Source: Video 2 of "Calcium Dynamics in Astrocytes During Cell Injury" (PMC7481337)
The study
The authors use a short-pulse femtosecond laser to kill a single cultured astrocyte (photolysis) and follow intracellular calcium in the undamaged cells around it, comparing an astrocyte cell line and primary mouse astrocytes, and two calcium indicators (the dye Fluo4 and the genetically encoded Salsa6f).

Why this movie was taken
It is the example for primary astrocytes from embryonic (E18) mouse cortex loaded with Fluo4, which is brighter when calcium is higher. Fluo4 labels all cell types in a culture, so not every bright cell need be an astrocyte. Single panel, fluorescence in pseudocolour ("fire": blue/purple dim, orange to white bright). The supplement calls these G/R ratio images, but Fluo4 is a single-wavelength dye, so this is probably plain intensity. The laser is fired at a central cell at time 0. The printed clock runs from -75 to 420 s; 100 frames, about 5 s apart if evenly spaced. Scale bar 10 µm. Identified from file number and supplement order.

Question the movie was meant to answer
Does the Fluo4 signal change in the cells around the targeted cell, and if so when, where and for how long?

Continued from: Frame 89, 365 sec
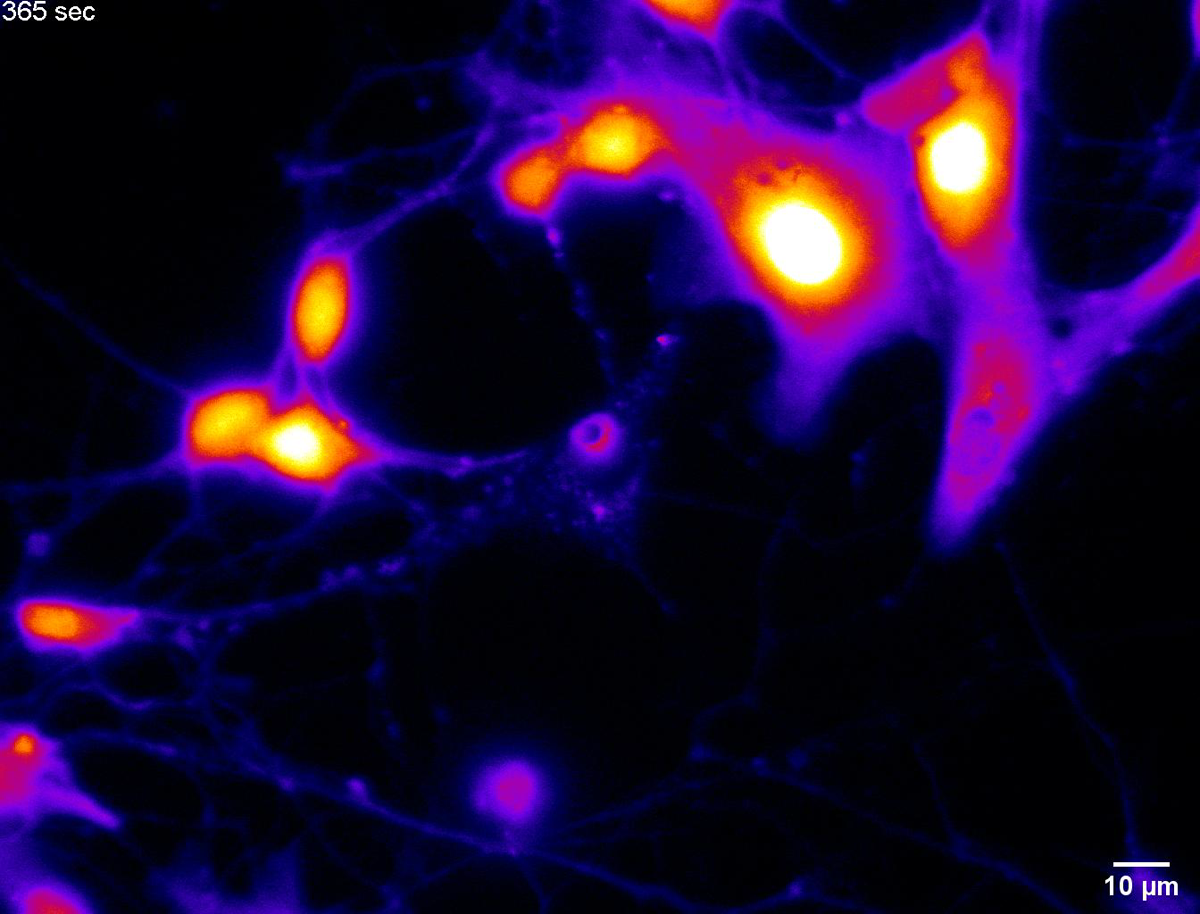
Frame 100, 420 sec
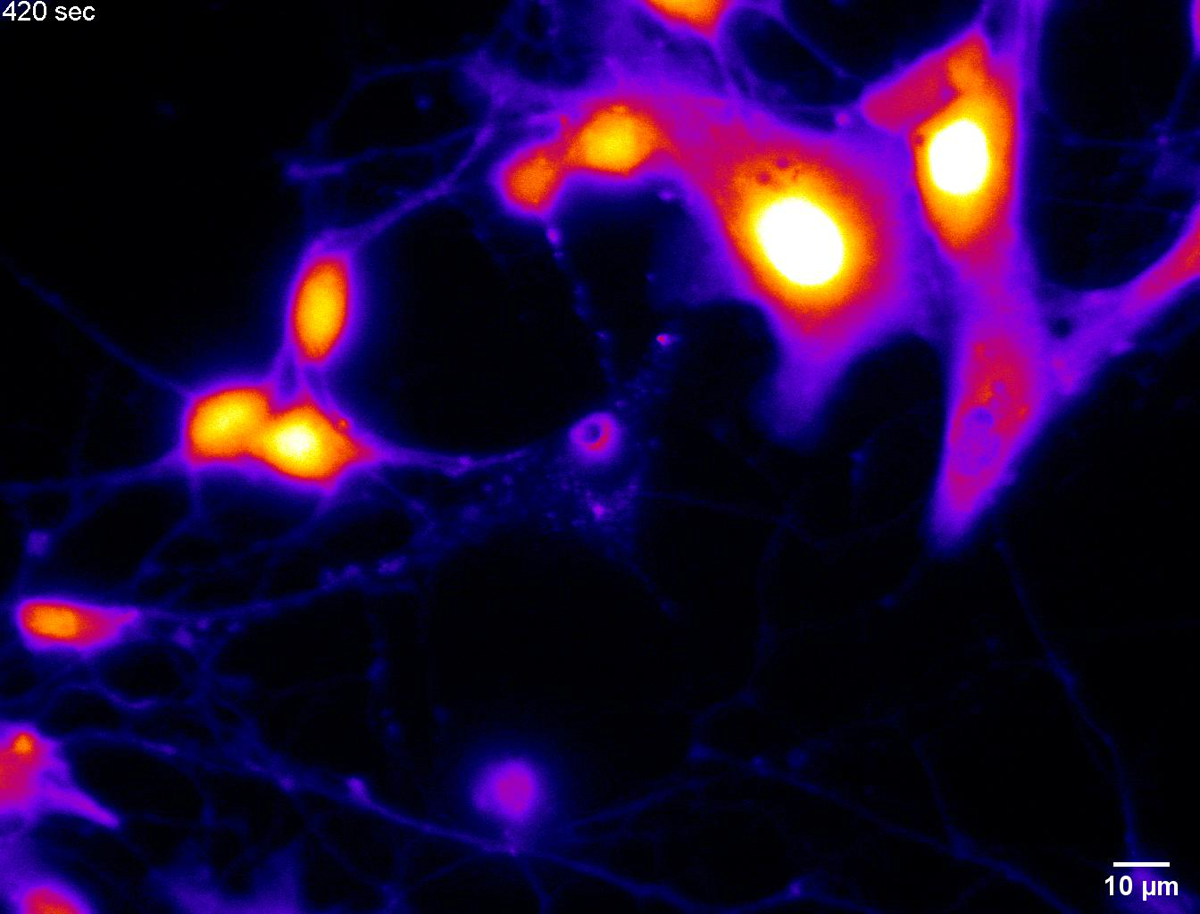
The flat, probable astrocytes end the recording with calcium still climbing. Saturation hides the centres, but the large astrocyte's unsaturated rim gains about another tenth, at no slower a pace than in the minute before, and the elongated cell's lower end and the flat cells at the left edge and lower left corner also keep rising. Calcium entry or store leak therefore still exceeds pumping, and no plateau has been reached. The isolated round cell stays level and the paired small cells fade, so general brightening cannot explain it. The paired cell that touches the target has now fallen to just below its pre-injury brightness, and its process is a broken row of beads.

Overall, the laser shot is followed by a calcium peak within one frame in many surrounding cells, partial recovery over the next minute, then a slow elevation that begins at about 45 s in the elongated cell, later in other flat cells, and lasts to the end. The immediate peak is closely tied to the injury. The late phase is less securely so, because without an unshot control, imaging stress or spontaneous activity could contribute. The target remains dead and leaky.

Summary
The culture keeps cytosolic calcium low by pumping it out of the cell and into stores, yet it was active before injury: a cell at the left edge flared, then a wave crossed one large, probable astrocyte at about 5 µm/s. At 0 s the laser damages the triangular cell. Fluo4 floods its nucleus, then leaks away over about a minute, leaving a pitted nuclear remnant and trapped grains that never recover, as expected of a permeabilised cell. Within one frame, calcium rises in most surrounding cells, some 115-125 µm away. In other astrocytes, ATP acting on purinergic receptors and signals passing through gap junctions carry such responses (PMC5640625; PMC10547170); neither is tested here. The flat cells clear much of the peak within about a minute, thin lamellae first, probably through SERCA and membrane pumps. They then rise again slowly, the elongated cell from about 45 s and the large astrocyte from about 140 s, and most are still climbing at 420 s, while most small cells level off or fade. Sustained entry or store leak is probable, but cell stress is possible.

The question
Yes, but the movie answers only partly. Fluo4 rises around the target in the 0 s frame, by about three quarters to fourfold in the flat cells. The isolated round cell about 60 µm away rises only about 40%, less than flat cells twice as far away, so distance alone does not decide. The first peak decays over 30-60 s, completely in the lower left corner cell and partly in others. The second rise leaves flat cells at 420 s about 1.3 to 2 times their brightness just before the shot, so the total duration is unknown. Five-second sampling hides any spread, saturation hides peaks, and whole-field brightness steps (down at 70 and 140 s, up at 90 and 170 s) blur the late phase. Without an unshot control, only the first peak is securely tied to the injury. In the companion movie of an astrocyte line, cells fall to a low level by about 45 s with no comparable sustained rise, so the late phase does not follow every such shot.

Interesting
1. The late rise is selective and staggered. Flat cells, including those at the left edge, brighten to the end in thin and thick regions alike, while the paired small cells and round cell dim; one clustered small cell rises slightly. This could reflect astrocyte store-operated entry, which sustains ATP responses in human astrocytes (PMC5601250). I am fairly sure of the difference, unsure of the cause. Test with Orai blockers, calcium-free medium, a ratiometric indicator, unshot controls and GFAP/neuronal staining.

2. The dim oval in the elongated cell's lower end matches its cytoplasm before the shot and at 135 s, but the cytoplasm is about 1.8 times brighter at 0 s and 1.4 times at 10 and 420 s. If it is a nucleus, cytosolic calcium rises without matching nuclear entry. Confidence in the cause is low; dye exclusion is possible. Test with nuclear staining and compartment-targeted indicators.

3. The process between the paired small cells and the target breaks progressively into beads after the shot: unevenness along it is steady before injury and has doubled by 420 s, while two other neurites do not change. Its cell loses nearly half its post-shot signal and ends just below its pre-injury level. Local degeneration through contact with the dead cell is probable. Confidence in the beading is high, in the cause low. Test with membrane and tubulin markers. The vacuole-like spots beside the large astrocyte's core were already there before the shot, so they say little about stress.

